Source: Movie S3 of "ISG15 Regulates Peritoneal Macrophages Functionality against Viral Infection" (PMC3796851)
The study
The authors compare cells from normal (ISG15+/+) mice and mice lacking ISG15 (ISG15−/−), a protein induced by type I interferon. They examine how the cells respond to vaccinia and influenza virus, and how macrophages handle particles and infected cells.

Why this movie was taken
It belongs to a set of live bead assays comparing the two genotypes, with or without interferon. This one shows ISG15+/+ resident peritoneal macrophages; its caption mentions no interferon, so they are taken to be untreated. Cells were given 1 µm latex beads labelled with GFP (green), about 10 per cell. Single panel: grey is the transmitted-light image of the cells, green is the beads; the cells themselves carry no fluorescent marker. The printed clock (h:min:s) runs from 00:00:00 to 01:32:26 over 112 frames, about 50 s apart if evenly spaced; the caption says 2 hours and the methods say every 10 min. Scale bar 75 µm.

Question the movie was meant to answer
Do these macrophages take up the beads, and if so, which cells, when and how many?

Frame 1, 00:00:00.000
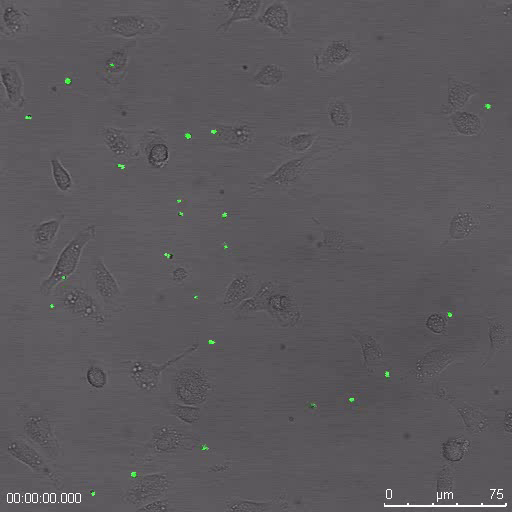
Resident peritoneal macrophages patrol the abdominal cavity and clear particles by phagocytosis. In human alveolar-like macrophages, scavenger receptors, MARCO above all, account for most binding of unopsonised 1 µm latex (PMC2527561); which receptors these peritoneal cells use on GFP-labelled beads is not known from the movie. Actin then pushes the membrane around the particle, and the sealed phagosome moves inward and fuses with lysosomes. A 1 µm bead can be engulfed within minutes of firm contact, so the slow step here is probably the encounter between cell and bead. These cells carry ISG15, but without interferon its level should be low, making this a baseline for the knockout and interferon-treated movies.

At the start, uptake has barely begun, if at all. The macrophages are attached and sparse; many are spread or elongated with granular, vacuole-containing cytoplasm, one extends a long thin process, and a few remain compact and rounded. Roughly two dozen bead signals are visible for some forty to fifty cells, far below the nominal ten per cell, so many beads may still be suspended out of focus. Most are over open ground between cells, several close to a cell edge; one image cannot say whether they rest there or float. Two overlie cell bodies, in the upper left and in an elongated cell at left, but one image cannot separate internalised from surface-bound beads. Spots wider than 1 µm may be clumps or glare, so spot counts are not bead counts.

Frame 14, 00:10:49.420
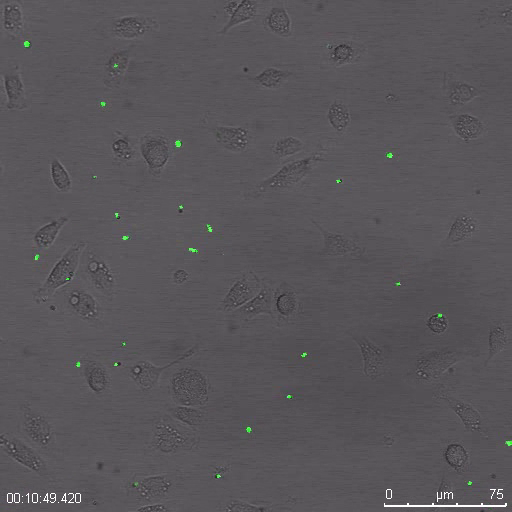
The macrophages are capturing beads slowly, and encounter looks like the limiting step. Beads in the open move by up to about 15 µm between successive frames with no lasting common direction, roughly the distance a 1 µm particle would diffuse in 50 s, so Brownian motion probably brings them to the cells. Several pass close to cells and move on, including a group beside the elongated cell at left at 7–9 min, so proximity often ends without retention.

Three signals do stay with their cells: the two noted earlier, and one beside the compact cell at right, which has sat at that cell's rim since about 1 min 40 s. That suggests firm, probably receptor-mediated binding, but the rim bead has not moved inward and internalisation is unproven.

The cells are active meanwhile. A rounded cell at upper left flattens and spreads. Next to the elongated cell, a neighbour throws up a curved membrane fold at about 7.5 min and then shows large clear vacuoles, without bead signal, probably macropinosomes formed from ruffles that closed around fluid.

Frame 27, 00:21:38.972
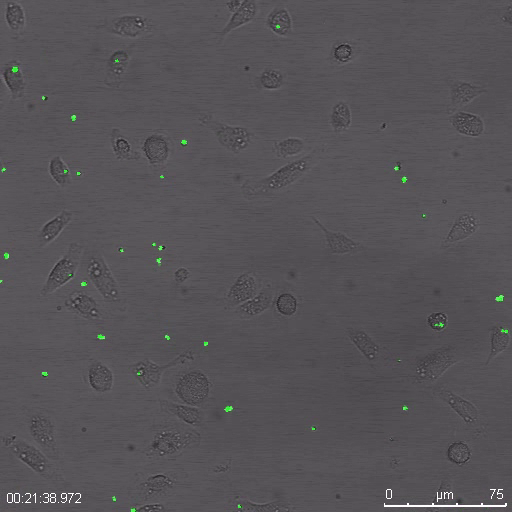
The macrophages have moved from occasional capture to sustained retention, with the first good evidence of inward transport. The cell with the long process meets a bead at its margin at about 12.5 min. By 18 min the signal lies about 7 µm further in, beside the vacuole, and it stays there. That fits engulfment followed by phagosome movement along microtubules or with actin; in other macrophages, actin-based motility matters more for 1 µm phagosomes than for larger ones (PMC5719076). Actin flow could also carry a surface-bound bead inward.

The compact cell at right gains a second signal by about 14 min, and by 15 min its first bead has left the rim and overlies the cell body. Four more cells keep signals: one at far right from 12.5–14 min, a small spindle-shaped cell from about 14 min, a cell cut off by the lower edge of the field from about 16 min, and one at the left edge from about 16.5 min. With the earlier two, about eight cells now hold beads, mostly one signal each.

Contact still often fails: beads pass over the vacuolated neighbours and leave. More beads are in the focal plane than at the start, about 35 signals against 23, so they are probably still settling and encounters should become more frequent. The top cell's bead appears only now, so its retention is untested.

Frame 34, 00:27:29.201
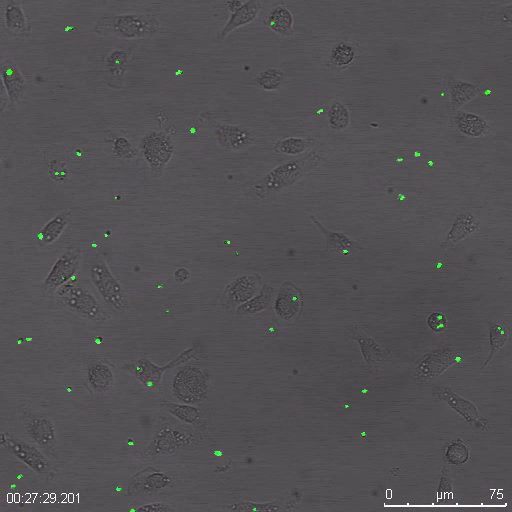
One of the bead-carrying macrophages appears to die while the others keep accumulating beads. The spindle-shaped cell takes its second signal at about 22.5–23.5 min, then contracts and, between 24 and 25 min, abruptly loses its sharp outline. It leaves a pale granular residue inside a faint round membrane, with both beads still attached. Such sudden loss of contrast fits lysis better than spreading; whether the beads had anything to do with it is unknown, since other carriers look healthy.

Several gains fall on cells already carrying a bead. The long-process cell gains a second at its margin by 26 min 39 s while its first stays beside the vacuole, the compact cell at right now shows about three, and the far-right cell holds two at one end. Probably some cells have more receptors or better adhesion, though the numbers are small. The top cell has kept its bead for nearly six minutes, supporting firm capture. About ten cells now hold beads, counting the pale remnant.

In the centre, a rounded macrophage has already spread at about 26 min, one frame before a bead meets its rim and remains. Contact therefore did not trigger the spreading, and a bead-free rounded cell near the top also flattens.

Beads still graze other cells and leave. Those touching three more cells only now are untested.

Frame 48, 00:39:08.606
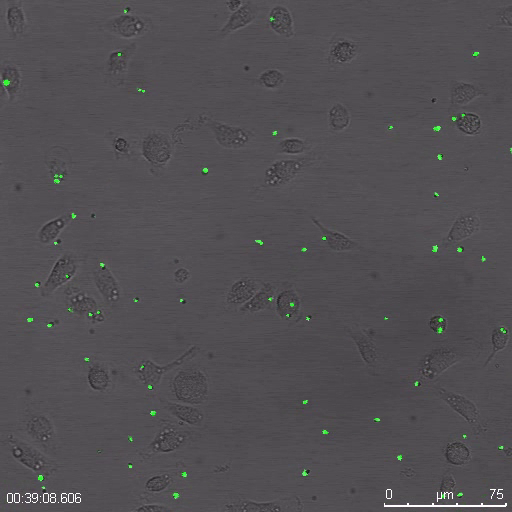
The macrophages are still recruiting new capturers, and about fourteen now hold beads. The upper-right cell binds one on its rim from about 31 min. One vacuolated neighbour of the elongated cell, which let beads pass earlier, pushes out a short protrusion by about 33 min and has two signals at that end at 37–39 min, suggesting active membrane can improve capture. A tapering cell right of centre loses the bead touching it at 27 min, then keeps another at the base of its process from about 33 min. A bottom-right cell keeps one from about 36 min.

Progress after binding varies. The central cell's first bead moves from near the rim to over the body, and a second, caught at the opposite margin at about 28 min, is drawn up against the body by 36–38 min. Both fit engulfment, or actin drawing bound beads inward. The long-process cell's second bead has stayed at its margin for over 12 min, so it may be bound without being engulfed.

The upper-right cell has rounded up, but so has a bead-free cell at upper left, so bead load need not be the cause. The beads in the focal plane have risen to about 60, and most remain free.

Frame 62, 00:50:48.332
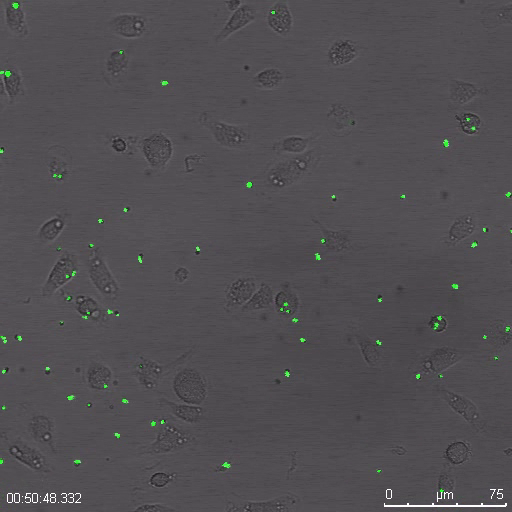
The macrophages are now adding beads mainly to existing carriers, and two more cells appear to lyse. The central cell goes from two to about three signals over its body; the upper-right cell's rim bead moves over the body by about 44 min and a second joins it by 47 min, consistent with engulfment. The corner cell at upper left is a new capturer from about 49 min. A second bead overlies the elongated cell at 51 min, too briefly to count.

A bead-free cell near the top loses its outline between 39 and 40 min, and the far-right carrier does so at about 43 min. Each leaves pale granular residue, as the spindle-shaped cell did, so lysis is more likely than spreading. It strikes cells with and without beads.

Binding can still reverse: the long-process cell's marginal bead is gone by 41 min despite its long stay, supporting attachment without engulfment. Its inner bead dims to less than a third from about 43 min. Acid quenching of GFP is possible, but a bead that sticks to the dead top cell at 43 min also loses its signal by 50 min while its dark body stays in place, so a focus change or bleaching is enough.

The vacuolated neighbour retracts its protrusion, rounds up and keeps at least one signal. A bead crosses the large round cell at about 47 min and leaves, so overlap alone is not uptake.

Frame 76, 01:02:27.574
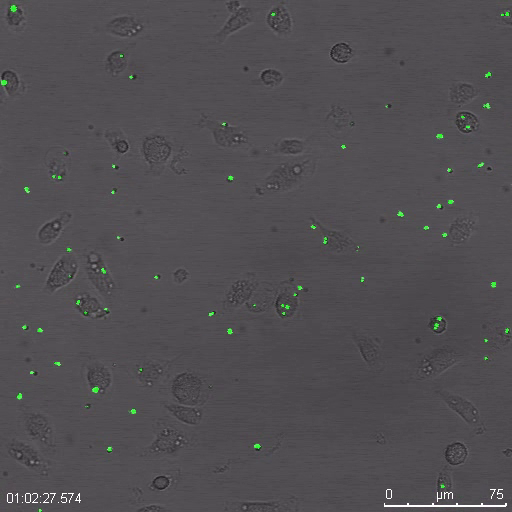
The macrophages that captured beads earlier mostly hold them, while new contacts still often fail, so binding remains selective. The compact cell at right, the rounded upper-right cell and the central cell keep several signals each. The vacuolated neighbour carries two through repeated protrusion and retraction, so they are firmly attached or enclosed. The tapering cell catches a second bead on its process at about 54 min and draws it some 6 µm down to the basal bead by 62 min, as if the process were collecting for the cell body; retrograde actin flow is the likely motor. The top-right corner cell is a probable new capturer.

The long-process cell has withdrawn its process by about 55 min. Its inner bead never leaves and brightens again from about 55 min, which irreversible bleaching does not explain and a focus change does.

A pale neighbour wedged beside the central cell loses its outline at about 57 min and becomes a faint rounded ghost, probably a fourth lysis. A bead overlies it then, but had not been held before.

Other cells do not retain what touches them. A round cell at lower left meets beads at several points of its rim, but they leave, and beads beside the spread cell at lower right around 58 min are gone by 62 min. Two bead-free cells near the top round up, so rounding does not require bead load.

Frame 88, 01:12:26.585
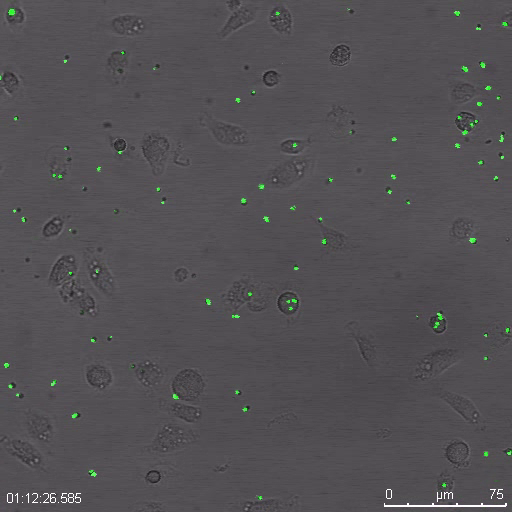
The macrophages are still loading mainly through cells that already hold beads. The rounded upper-right cell goes from two or three signals to about five, the newest on its rim, where they are probably bound but not yet enclosed. The central cell rounds up with three or four signals over its body, and the compact cell at right keeps its cluster. The long-process cell, now without its process, binds another bead at its margin at about 68 min. Such carriers probably have more receptors or better-placed membrane.

Loss of signal is not loss of the bead. The long-process cell's inner bead fades out between 68 and 72 min, but its dark body stays in the same place. A second bead that binds the early carrier at upper left at about 65 min likewise fades by 69 min and remains as a dark body. The vacuolated neighbour holds its beads while compact until about 69 min, then stretches out, and its signals fade almost completely within two frames; with these examples, a focus change is more likely than release. Acid quenching could add to it in live cells.

The large round cell meets beads at changing points of its rim without keeping one, and the smaller round cell to its left has lost its rim bead by 66 min.

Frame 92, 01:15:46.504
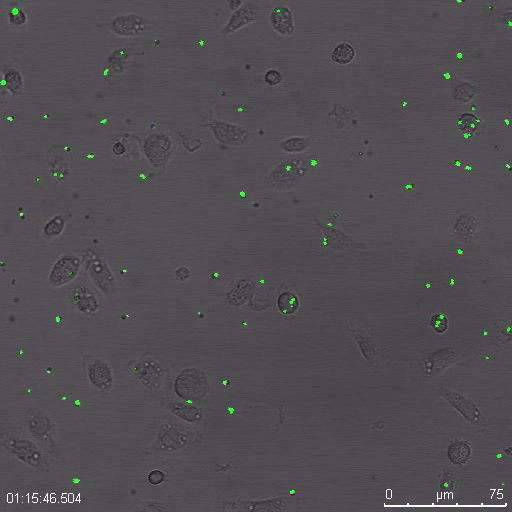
The macrophages are holding their established bead loads while newer attachments fail, so firm retention still separates carriers from other cells. The rounded upper-right cell keeps about five signals, and the central and compact right-hand cells keep their clusters.

In contrast, the pale round cell at right holds a bead on its rim until about 74 min, then releases it. That fits weak surface adhesion that never progressed to a phagocytic cup. The oval cell above centre is touched at about 72 min, but the bead has gone by the next frame. The large round cell has beads at changing points of its edge, suggesting repeated encounters instead of capture.

The vacuolated neighbour draws back into a compact shape and faint signals reappear over it, favouring a focus change over release. The tapering cell's basal signal separates into two; these are the original bead and the one it drew down its process earlier, so this is not a new gain. Another bead only now touches the top of that cell.

The bead that had shifted along the edge of the broad vacuolated central cell moves off it to the upper edge of the pale ghost alongside, so capture by the broad cell is not supported.

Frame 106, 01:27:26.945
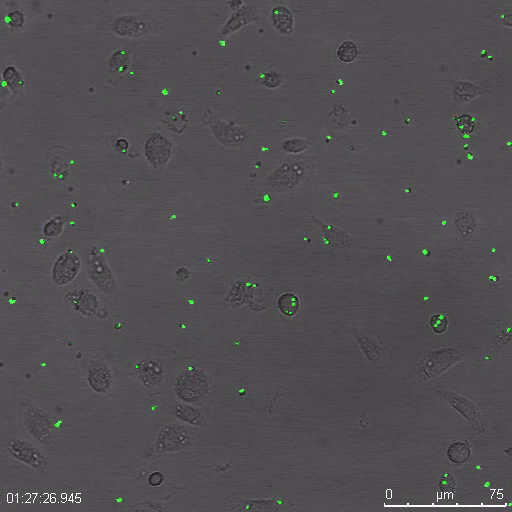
The macrophages are holding their established loads and still slowly recruiting capturers. Signals that stay put for at least five minutes rise from about 25 at 62 min to about 30, while roughly fifty others pass through the focal plane, so most encounters still fail. The tapering cell keeps a third bead, at the base of its process, from about 76 min. A round cell near the top, bead-free until now, holds one at its rim from about 81 min; the bottom-right cell gains a second at about the same time, and the cell at the lower edge of the field again carries one or two. A small shrunken cell at upper left has one at its rim from about 86 min, though its dark, condensed form suggests it may be dying.

The vacuolated neighbour stretches, rounds up by about 81 min, then extends again, with signal visible in most frames. Retention through such remodelling favours firm attachment or enclosure. The long-process cell keeps its marginal bead.

The elongated cell's bead, present since the start, loses its fluorescence within one frame at about 82 min, yet its dark body stays in the cell. So abrupt a loss fits a focus change better than slow acid quenching.

The bead at the edge of the pale ghost beside the central cell stays there, a bead held by a remnant and not by a live phagocyte. The slender vacuolated cell beside the elongated one meets beads at its tip from about 86 min, and the large round cell again meets beads at changing points of its rim.

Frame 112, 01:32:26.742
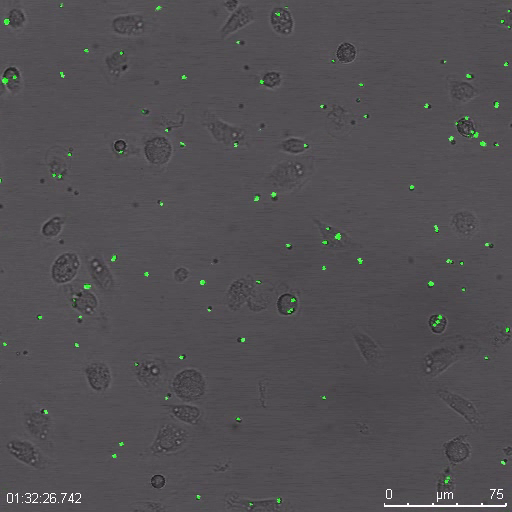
The macrophages end the movie with a minority of carriers and many beads still free, so uptake is uneven and probably limited by binding. Nearly ninety signals are now in the focal plane, about four times the number at the start, and roughly half are still not held. The compact right-hand cell keeps its cluster. The central cell also keeps its beads, though they rearrange over its body between frames, through transport, cell movement or focus. The rounded upper-right cell keeps several signals, but the extra beads beside its lower edge keep changing position, so they are probably loosely bound or passing.

The tapering cell holds its two basal beads and the third on its process, and a larger signal, perhaps a clump, moves from beside the process onto its body within about two minutes. The cell at the left edge keeps a second signal from about 87 min, and the round cell near the top and the shrunken cell at upper left keep their rim beads. The oval cell above centre has a bead at one end in the last two frames, and the top cell shows a second; these and the clump are too recent to count.

The elongated cell's bead remains as a dark body without fluorescence. The slender cell beside it has no bead at its tip, and the large round cell's rim is again clear. By 92 min these macrophages clearly retain beads, mostly one or two per carrier, but transmitted light cannot prove how many are enclosed.

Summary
These resident macrophages capture beads through chance contact, adhesion and, in at least some cells, probable engulfment. Free beads wander with no common direction, as in Brownian motion, and go on settling: signals in the focal plane rise from 23 to nearly 90. Many touch a cell without staying, so firm binding limits capture more than encounter alone. At the start two cells carry overlying signals and one bead reaches a rim by about 2 min. About eight cells hold beads by 22 min and about fourteen by 39 min. Inward movement is clearest in the long-process cell, where a bead met at the margin at 12.5 min lies about 7 µm inward by 18 min. The central cell draws in beads from opposite margins, and the tapering cell draws one about 6 µm down its process. The upper-right cell reaches about five signals by 72 min. Binding can reverse: one marginal bead left after more than 12 min. Late capture is slow but continues, with several new carriers after 76 min. Meanwhile four cells, two of them carriers, abruptly pale and probably lyse, at about 25, 40, 43 and 57 min.

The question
Partly answered. These macrophages capture and retain beads, and probably internalise some. About two fifths of the forty to fifty cells, roughly eighteen, hold beads by 92 min, including two pale remnants and one cell whose bead remains only as a dark body. Most carry one or two, with about three to five in the compact right-hand, central, upper-right and tapering cells. Most carriers appear between 12 and 50 min. Signals that stay at least five minutes rise from 2 at the start to about 11 at 22 min, 22 at 51 min and 30 at 87 min. Enclosure is unproven because nothing distinguishes inside from outside beads, and clumps and focus make counts approximate. One field says nothing about ISG15's effect; the knockout movie has far fewer beads in view, so raw counts cannot be compared.

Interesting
1. Four cells lose their sharp outline within one to three frames and stay as pale granular remnants, some inside a faint round membrane. In other macrophages, swelling and an end to movement mark membrane permeabilisation (PMC5682879), so lysis is likely here, by an unknown route. Two were carriers and two held no bead, and the same change occurs in the knockout movie, so neither beads nor ISG15 need explain it. Beads on remnants should not be scored as uptake by live cells. Moderate to high confidence; test with a membrane-impermeant dye.

2. Some held beads lose GFP signal while their dark body stays in place: in the elongated, long-process and early upper-left cells, and on one dead cell. The dead-cell case shows that acid phagosomes are not required, and the long-process bead once dimmed and recovered, so focus is the likeliest cause. Counting fluorescence alone would underestimate load. Moderate confidence; test with z-stacks and a pH-insensitive bead dye.

3. Carriers often gain further beads while neighbours lose theirs. They may start with more receptors, or a first bead may prime them. Low to moderate confidence, given few cells and unequal exposure. Stain for MARCO and SR-A, and add differently labelled beads in sequence.

